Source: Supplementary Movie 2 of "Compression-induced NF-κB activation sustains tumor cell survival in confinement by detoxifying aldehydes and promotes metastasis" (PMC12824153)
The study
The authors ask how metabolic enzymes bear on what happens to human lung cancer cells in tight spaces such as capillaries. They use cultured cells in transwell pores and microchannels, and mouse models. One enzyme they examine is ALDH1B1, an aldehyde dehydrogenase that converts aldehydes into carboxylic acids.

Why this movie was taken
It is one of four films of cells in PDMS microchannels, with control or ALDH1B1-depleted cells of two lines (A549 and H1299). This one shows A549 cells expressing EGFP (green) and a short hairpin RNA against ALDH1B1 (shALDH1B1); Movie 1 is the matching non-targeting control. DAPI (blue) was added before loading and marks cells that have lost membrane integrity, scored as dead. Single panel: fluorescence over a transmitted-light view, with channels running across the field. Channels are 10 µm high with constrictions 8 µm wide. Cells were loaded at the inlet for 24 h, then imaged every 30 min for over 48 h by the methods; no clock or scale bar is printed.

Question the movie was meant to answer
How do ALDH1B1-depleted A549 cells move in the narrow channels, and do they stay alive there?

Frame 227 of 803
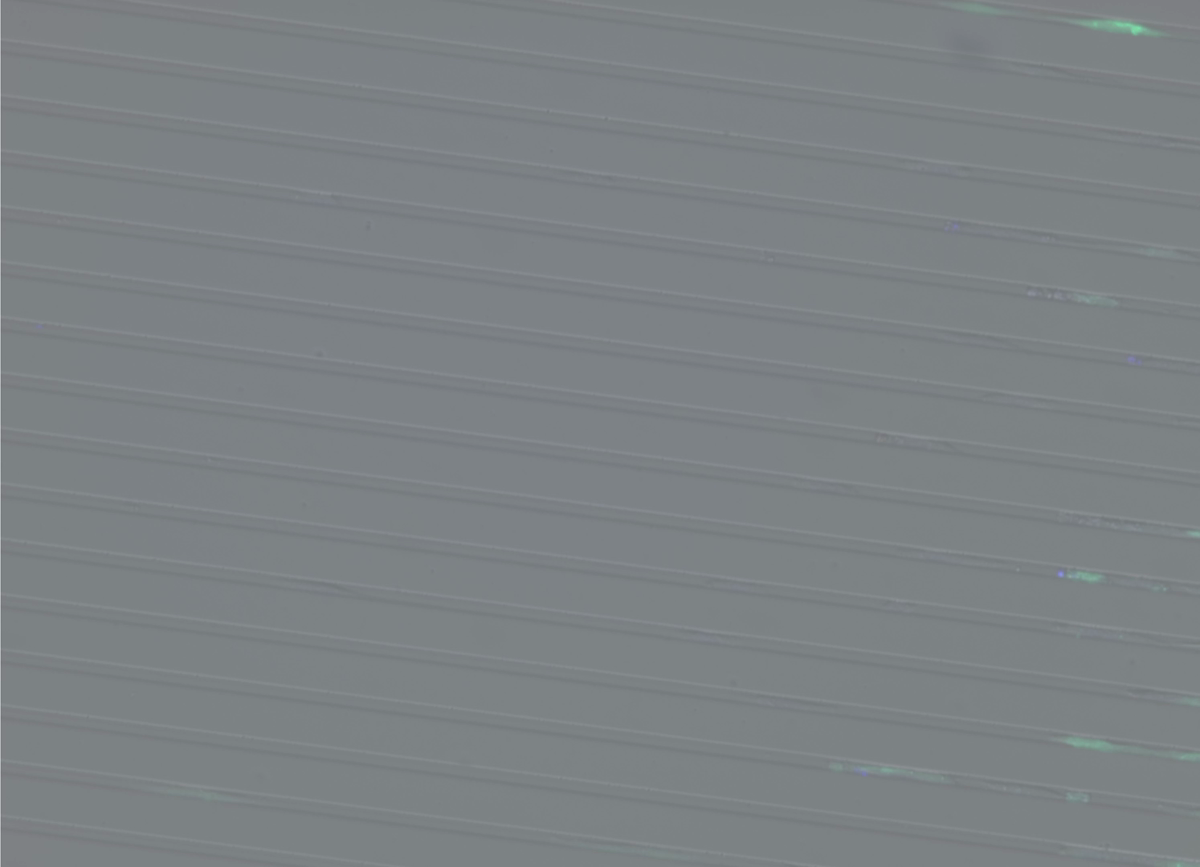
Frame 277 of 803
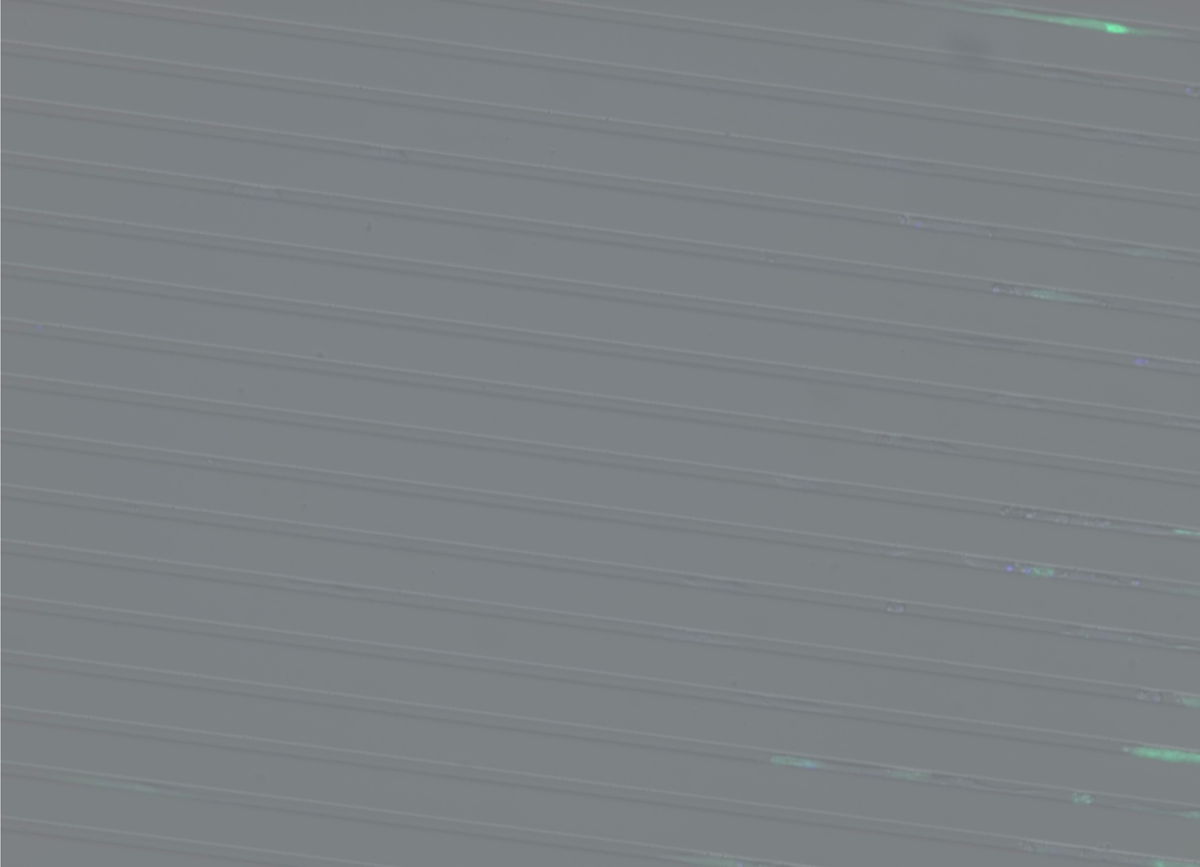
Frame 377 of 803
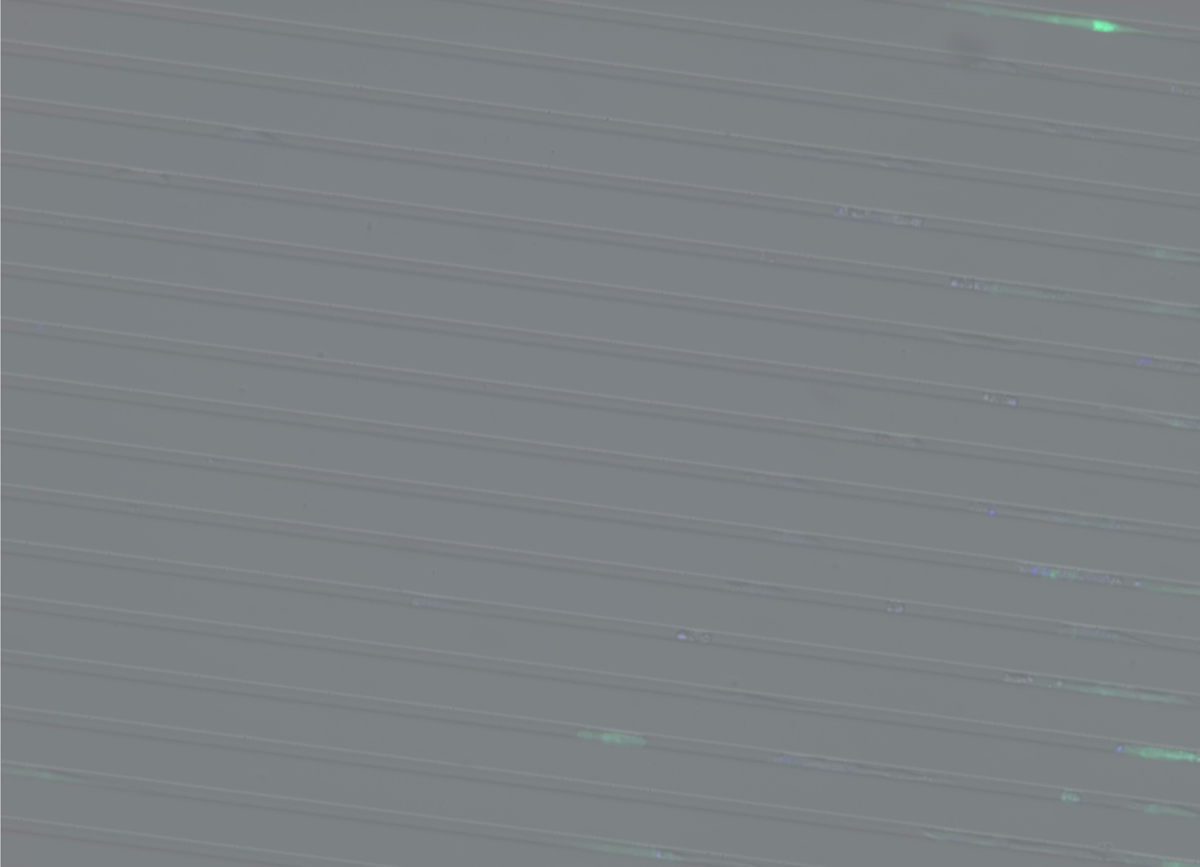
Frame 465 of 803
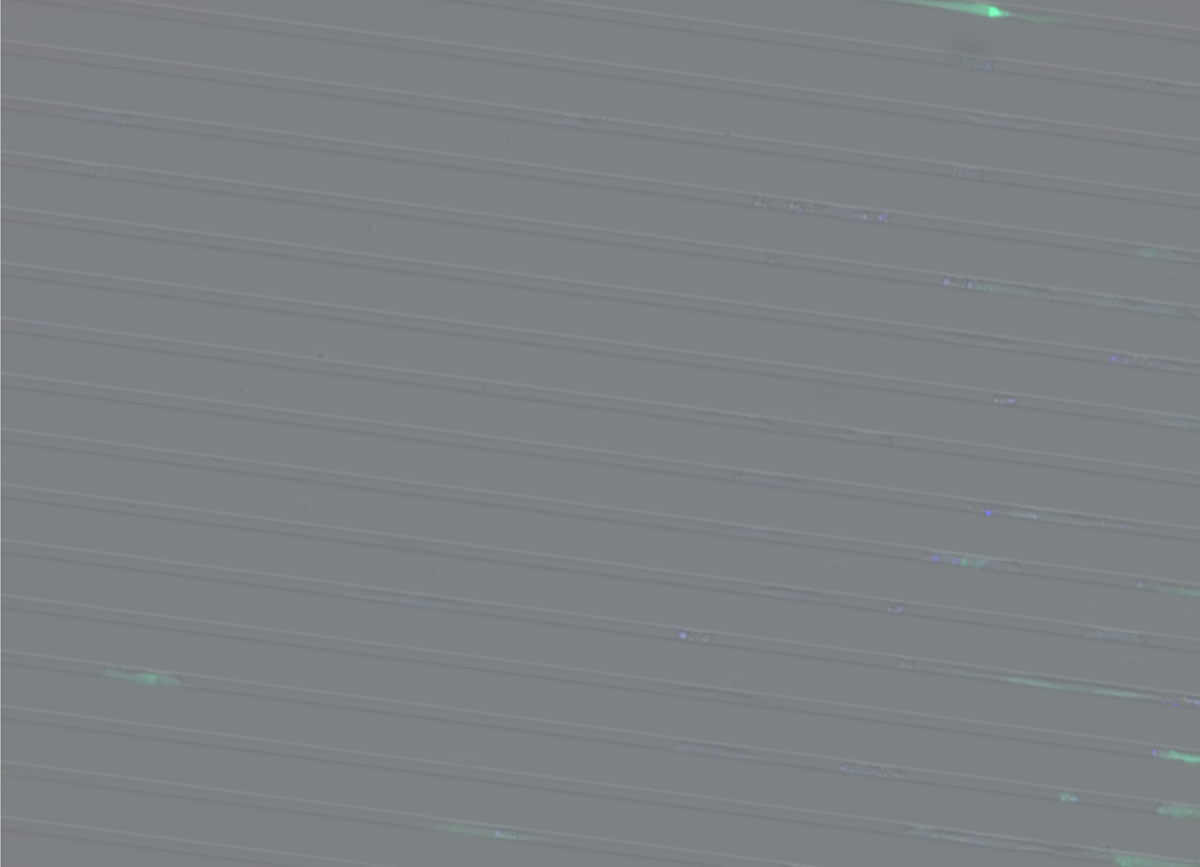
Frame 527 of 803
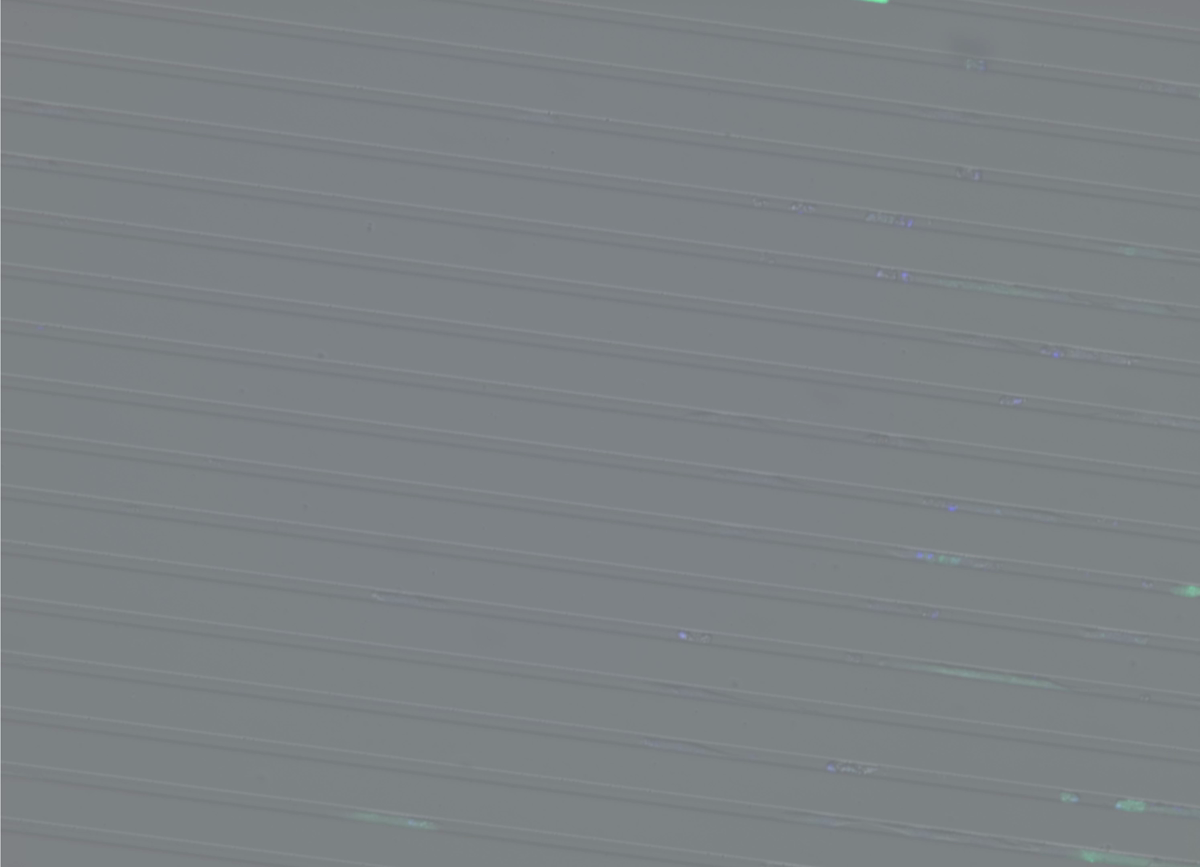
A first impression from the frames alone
A bright cell meets a long-arrested neighbour, and the two then leak and rupture together. The small EGFP 'fragment' of the late notes seems to be the cell that collapsed into a granular block near frame 227, since a block stays at almost the same place through frames 227-518. A brighter EGFP cell closes on it around frames 541-586. By frame 627 both carry faint DAPI, and near frame 740 both lose most EGFP and gain DAPI within one image. Sharing both steps after contact suggests coupling rather than two independent deaths. Ferroptosis is known to spread between neighbouring cells, and ALDH1B1 loss could raise lipid aldehydes, so contact-spread death is a plausible guess. Cytoplasmic continuity, a shared local stress or chance remain possible with one pair.

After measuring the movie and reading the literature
Two neighbouring cell corpses burst together
Two shrunken, apparently dying lung cancer cells lying close in one narrow channel lost their contents in the same picture, but some isolated shrunken cells in other channels did the same alone, so this single pair does not show death spreading by contact.

What could not be tested comes first: there is one pair, no marker of death type, and no way to shuffle pairs. What is seen is narrower than the first reading.

Two cells in one channel do lose their green contents in the same image. The left cell collapses into a granular block near frame 220. A brighter cell collapses near frames 471-497, slides toward it as a rigid block and arrives near frames 597-609. At frame 739 both release EGFP, 1584 to 221 on the left and 5682 to 749 on the right, while DAPI about doubles in each. Background, stage and other cells' EGFP do not step. Their separate histories rule out one cell in two pieces.

The coupling story fails on order. The left DAPI cap passes threshold around frame 384 and the right around 484-497, while the bodies are still 65-75 pixels apart. Both had collapsed before they met, then lay close for 11-12 images. Contact cannot have started the first stage of death.

The late step does not need a neighbour. Of 19 other arrested bodies tracked in three movies, 4 lose EGFP and gain DAPI in one step; 3 more show a DAPI step with little or no EGFP to lose, 9 show no clear step and 3 could not be scored. Among the 6 with a clean EGFP block, 4 rupture alone, 2 of them in the non-targeting control, and 2 stay intact for about 24-26 images. So the step recurs without contact and without ALDH1B1 loss, but is not universal.

A lone body two channels away makes its DAPI step at the same frame 739, and another in that channel begins to move then. Other corpses do nothing, so a field-wide trigger is not shown.

I infer secondary necrosis of apoptosis-like corpses, about 70%. The source shows that both lipid peroxidation and caspase-3/7 rise in confined knockdown cells, so it cannot decide the death type here. Why the two coincide is open. Rough chance models give 1-17% for a pair picked because it coincided; the low end is against pure chance. Mechanical coupling of plugs is the live alternative: bodies move at rupture, although one lone block ruptured with almost no movement, and another was pushed by a live cell without clearly rupturing. Published ferroptosis spread runs from dying to living neighbours, a different sequence.

The paper does not describe the pair, and no other film has a clear second one. The shared rupture is real; spread of death by contact is not supported.

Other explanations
1. Contact-spread ferroptosis (about 5%). For: the source reports more lipid peroxidation in confined knockdown cells; spread through close membranes is published. Against: both bodies had collapsed and carried DAPI before meeting; closeness preceded rupture by 11-12 images; 4 of 6 scorable lone bodies show the same step, 2 of them in the control; an unrelated body stepped in the same image. Not tested: any lipid or iron marker.

2. Local mechanical or hydraulic coupling (about 25%). For: the bodies fill the channel; at k59 the left cap moves 12 px and the right 2 px, and at k61 both shift left together; cell material lies just inlet-side; y698R moved when y698L stepped; control y688 was displaced after rupture. Against: movement may follow loss of the seal; y94 ruptured with almost no movement; movie 4 y762 was pushed by a live cell at k45-47 without a clear rupture. Pressure was not measured.

3. One cell in two pieces: excluded by separate arrival and collapse. A cytoplasmic bridge formed later: not resolved; a gap is visible (about 3%).

4. Display, focus, bleaching or spliced-image artefact (<2%): background, stage and other cells' EGFP unchanged.

5. EGFP bleed-through posing as DAPI: cannot explain blue rising while EGFP falls.

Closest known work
PMC10657445 (opened, passages), nearest: uncleared apoptotic cells lose membrane integrity over time (secondary necrosis); swelling activates NINJ1. Same: late release of contents. Differs: mostly MEFs, unconfined, no pair timing.

PMC5216131 (opened, passages): unscavenged apoptotic cells progress to lysis through cleaved DFNA5. Same: two-stage sequence. Differs: macrophages and other lines, unconfined.

PMC11947162 (opened, passages): ferroptosis spreads to adjacent cells after a delay, depending on distance and contacts. Same: adjacency. Differs: neighbours were living cells that then oxidised and died; here both had collapsed before meeting.

PMC11639682 (abstract only): ferroptotic waves about 5.5 um/min. PMC10427377 (abstract only): survival in prolonged confinement. PMC7644276 could not be opened.

Left as new: only one same-image rupture of two neighbouring corpses in a channel, cause unknown.

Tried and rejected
Global intensity, stage and splice step at frame 739: rejected. One cell in two parts: rejected by kymograph. Shared DAPI step after meeting: rejected, onsets k30 and k38-39. Automatic EGFP-loss search in the main movie found the pair, but other hits were mostly moving cells or edges and it missed dimmer blocks; it ran out of memory on the other movies, so I used kymographs and a per-body count. Some windows in a check missed their bodies and were redone in a check. Movie 4 y77 as a second paired rupture: ambiguous, probably one two-lobed cell. Not scored in the count: control y95R, movie 4 y762 late and y638 (other cells crossed the window). Field-wide trigger at k59: not supported. Shuffled-pair test: not possible with one pair.

